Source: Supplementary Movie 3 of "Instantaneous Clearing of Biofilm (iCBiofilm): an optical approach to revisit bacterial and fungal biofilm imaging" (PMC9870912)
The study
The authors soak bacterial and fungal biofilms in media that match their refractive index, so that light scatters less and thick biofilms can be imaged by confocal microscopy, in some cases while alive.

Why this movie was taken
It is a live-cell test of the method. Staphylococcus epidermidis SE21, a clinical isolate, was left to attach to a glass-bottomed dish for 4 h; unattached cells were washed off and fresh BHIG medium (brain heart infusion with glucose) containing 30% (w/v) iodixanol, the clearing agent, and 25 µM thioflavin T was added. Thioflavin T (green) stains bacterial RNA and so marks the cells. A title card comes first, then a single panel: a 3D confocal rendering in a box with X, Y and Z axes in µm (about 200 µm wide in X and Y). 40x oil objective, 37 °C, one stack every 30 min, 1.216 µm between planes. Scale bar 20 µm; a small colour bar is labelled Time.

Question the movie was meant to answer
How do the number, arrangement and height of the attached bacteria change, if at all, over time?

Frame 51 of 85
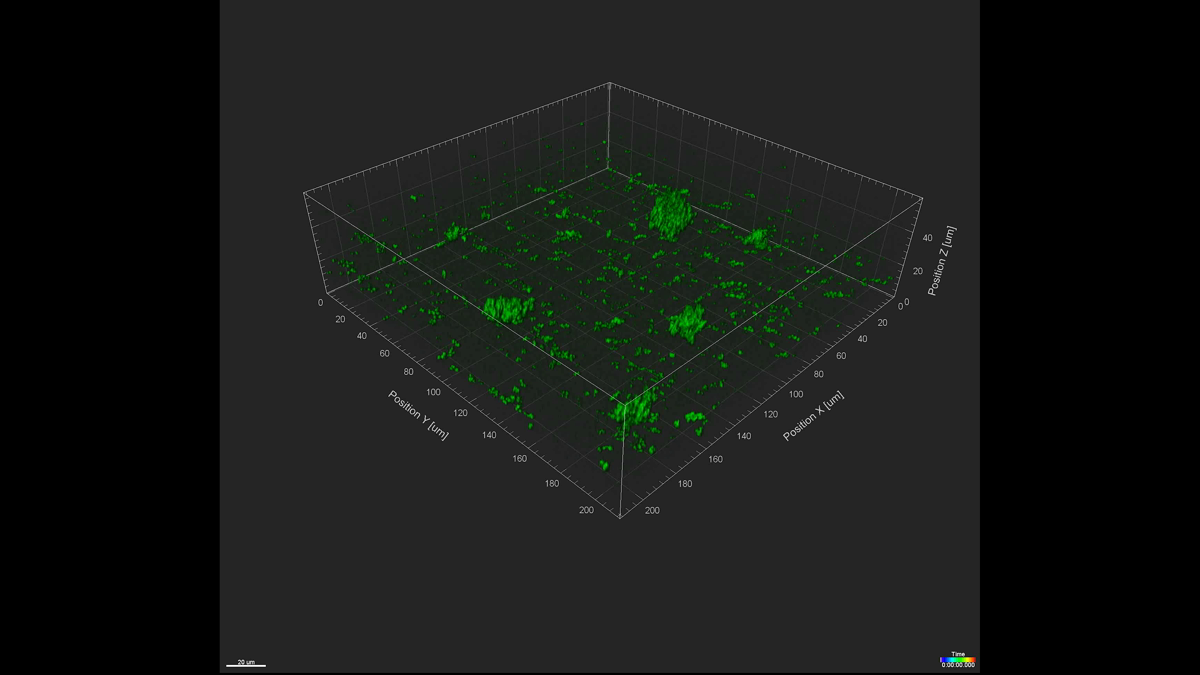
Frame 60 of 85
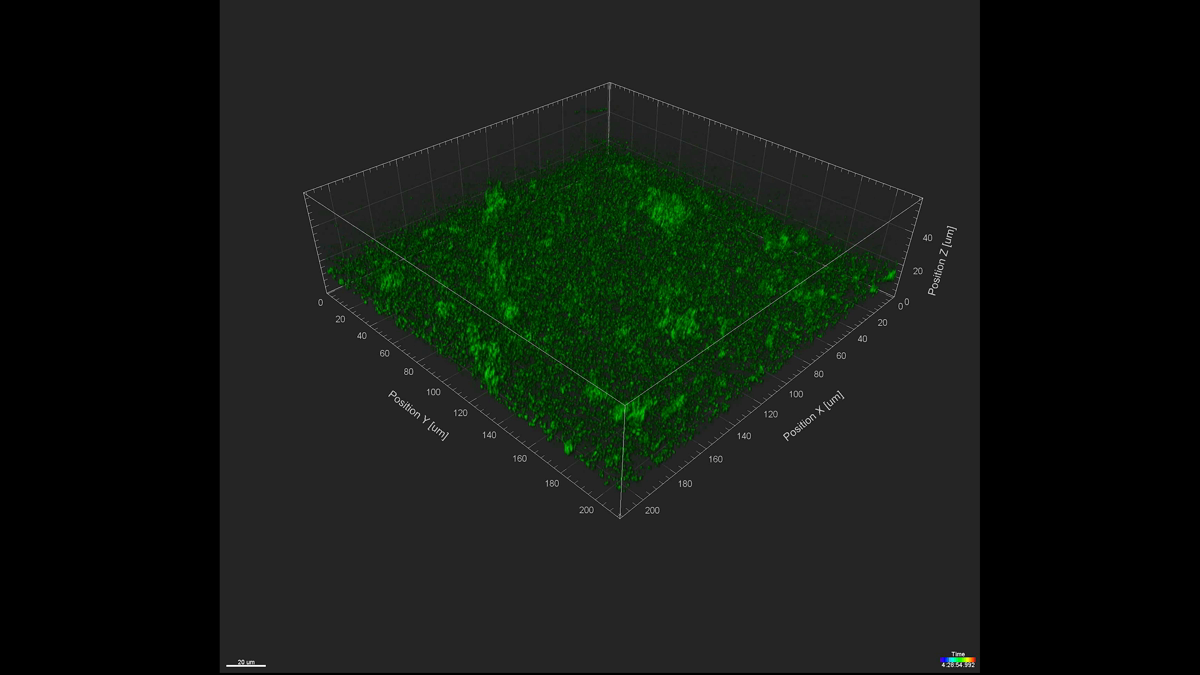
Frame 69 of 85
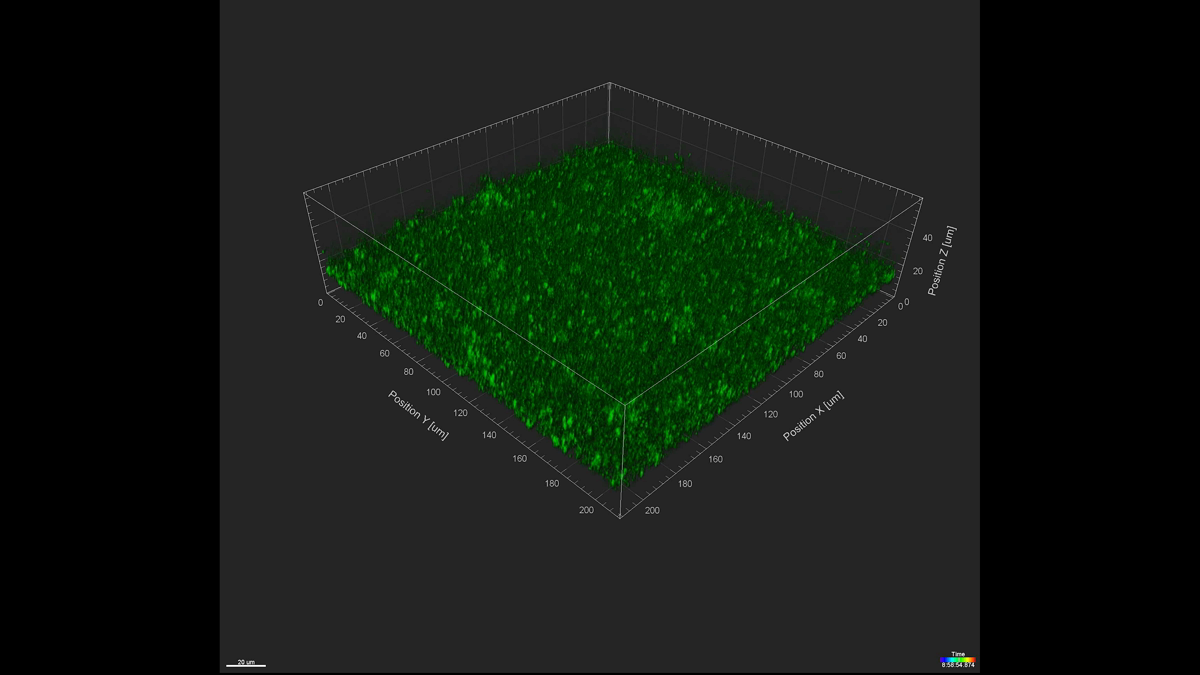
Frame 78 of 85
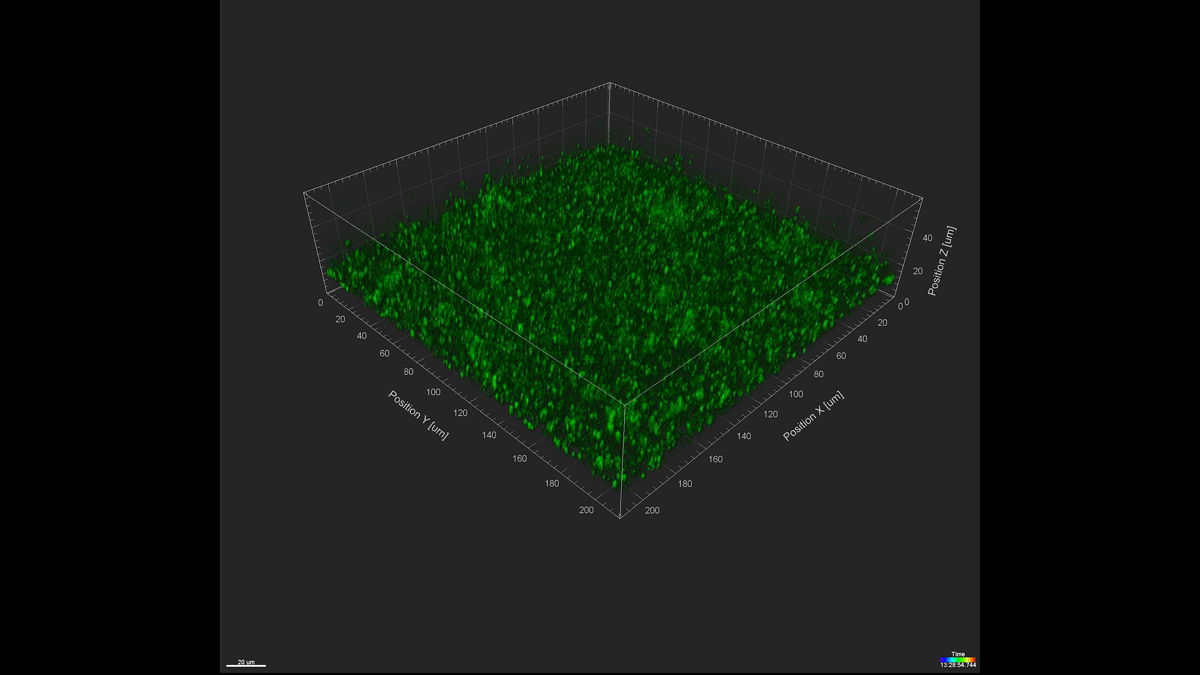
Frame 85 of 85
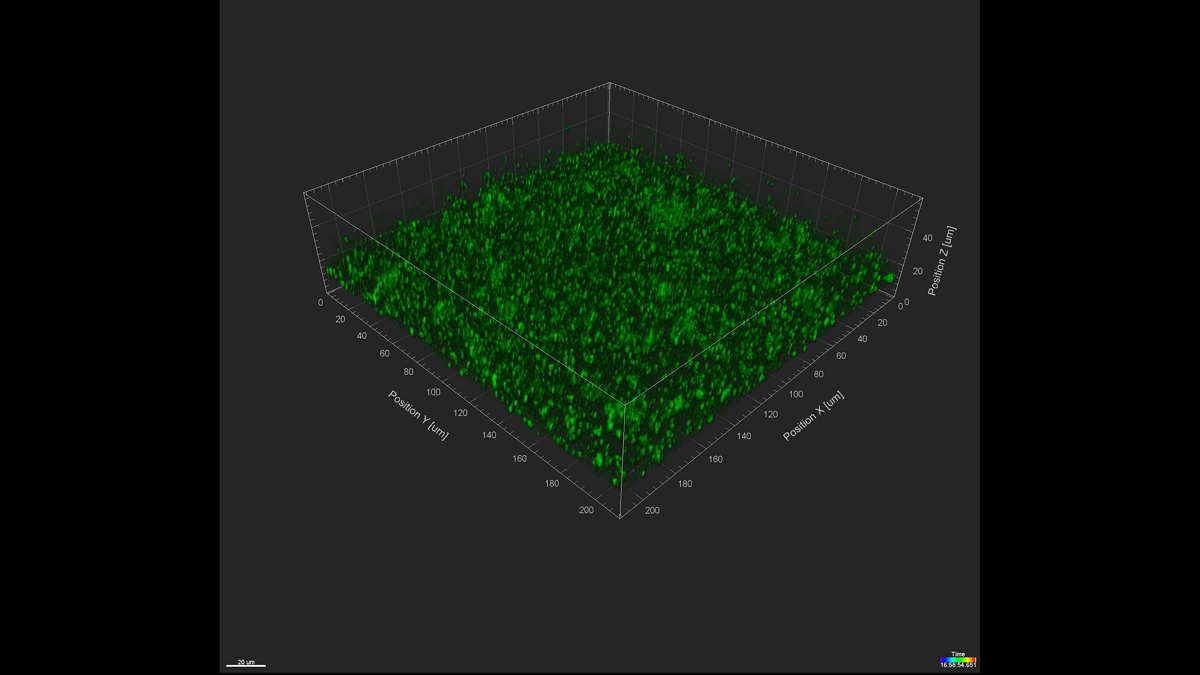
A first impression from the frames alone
A fairly evenly stained population separates into sparse bright cells among dim neighbours. Frames: from about 7 h, bright single cells or tiny groups stand out, become more numerous and gain contrast as the stain between them fades up to 17 h. General bleaching or dilution of dye should dim cells more evenly. Inference: the cells may be diverging in RNA content, membrane potential or envelope integrity. Competition for a fixed 25 µM dye pool could also favour cells that bind it best. If physiological, this could be a dormant, persister-like or dying subset emerging in an isogenic biofilm. The time course starts as vertical growth slows, which suggests a link to growth arrest.

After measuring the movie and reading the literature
Ageing biofilm stain turns patchy, not clearly two populations
After about 8 hours of growth, the dye signal in one living skin-bacteria biofilm became uneven, with bright spots that mostly stay in place, but brightness spread out continuously rather than splitting into two kinds of cell, and the cause is untested.

What cannot be settled comes first. The cause needs a viability stain, an independent potential dye, rRNA FISH, a constitutive reporter and dye or light controls. None exists for this rendered movie, and the same-strain comparison, SE21 with MitoTracker, does not reproduce the effect (0 of 1), although it is lower in magnification and near display saturation.

What is seen: Staphylococcus epidermidis SE21 first fills the glass until thioflavin T signal forms an almost even carpet, then the carpet turns patchy. Contrast is lowest at about 8 h (CV 0.28) and rises to 0.48 at 17 h; prominent spots go from 34 to 98, dark percentiles fall and bright ones rise. This holds in 3 of 3 regions. Simple bleaching would not raise the bright end. The spots last: about 71 of 92 at frame 78 are matched 3.5 h later, against 12% by chance. Rearrangement therefore slows; growth itself was not measured.

Several measurements restrict the claim. Peak brightness broadens into one hump, and two components are disfavoured at the end. Histogram change is nearly linear. Pixels bright at frame 69 fade about 11% by frame 85, against 14% for the dimmest; after frame 77, random sites do not fade. Total local peaks fall. Spots about 2 um wide, stretched in depth, are not shown to be single cells. The even starting state is partly overlap, since contrast was high when cells were sparse.

Among three other dye-stained growth movies, one repeats it: S. aureus MR23 with MitoTracker fades while fixed bright points remain, though mostly this is general fading. MR4 dims and goes lumpy. Unstained SE21 keeps thickening in reflection, which argues weakly against wholesale cell loss.

The best account is unequal retention of a charged dye in an ageing static culture (about 45%), ahead of projection and haze effects (28%), dye competition (15%) and local cell loss (10%). ThT is used as a bacterial potential indicator, and the authors suggest falling potential for MR23; for this movie that is inference. Nothing supports persister, dormant or dying cells.

The paper prints the change in Fig. 2f without comment in the passages found. The nearest opened study, gonococcal colonies, already shows scattered dye heterogeneity with slow general depolarisation, but early and transient. What remains new is late, lasting patchiness in one S. epidermidis movie: a modest new case of a known kind.

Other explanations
(a) Optical/rendering: a crowded projection averages cells into an even carpet, then clears as haze, out-of-focus light or moving cells decline. About 28%. For: contrast was high when cells were sparse, so the even state is partly overlap; near-affine histogram change. Against: new spots appear gradually at lasting positions and bright percentiles rise. Focus/Z steps of 1-2.6 px at frames 62, 71-72, 77-78 do not make a steady 9 h trend. 
(b) Competition for a fixed 25 uM dye pool, with strongly binding or permeable cells as sinks. About 15%; untested; compatible with the main account. 
(c) Local cell loss or lysis opening gaps. About 10%. For: stained area falls 106,682 to 101,831 px, total peaks fall, grey background shows late. Against: unstained SE21 in reflection thickens to the end, but another dish and a surface view. 
(d) Bleaching/phototoxicity alone. About 2%: bleaching does not raise upper percentiles; light-induced permeability is untested.

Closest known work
Nearest opened: PMC9847958, gonococcal colonies. Single-cell TMRM signal is heterogeneous and spatially uncorrelated, most cells depolarise over hours, then a hyperpolarised shell marks slower growth. Same: scattered cationic-dye heterogeneity with general decline. Differs: heterogeneity there is early, with 1-2 min events, measured against a constitutive GFP. Left as new here: only that late, hours-long patchiness appears in one S. epidermidis ThT movie. 
PMC6511025 (opened): ThT as potential indicator and proliferative versus inhibited cells in B. subtilis/E. coli; no biofilm ageing. 
PMC4070908 (opened): static S. epidermidis aggregates, a subpopulation lyses at 7-10 days; later and structural. 
Abstract only: PMC4685274, persister subpopulations in S. epidermidis biofilms; PMC6482146, 24 h S. epidermidis biofilm mostly PI-positive in situ while 68% of cells are metabolically active; PMC13718426, metabolic subpopulations in S. aureus biofilm under vancomycin. No report of this ThT time course was found in the searches made.

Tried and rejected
Whole-image brightness mixes coverage with contrast, so a fixed carpet region and three depths were used. Spots picked at the last frame exaggerate brightening, so spots were also picked at 69 and 77 and pixels binned by 69 and 75; these weaken the 'bright hold, dim fade' account. The contrast measure detects a visible case: it is highest in sparse early frames. No duplicate frames: consecutive differences 0.87-1.83. Two-population test failed late. MR4's rising CV (0.25 to 0.65) was not counted as a repeat, because its 95th and 99th percentiles fall with the median and broad lumps form.

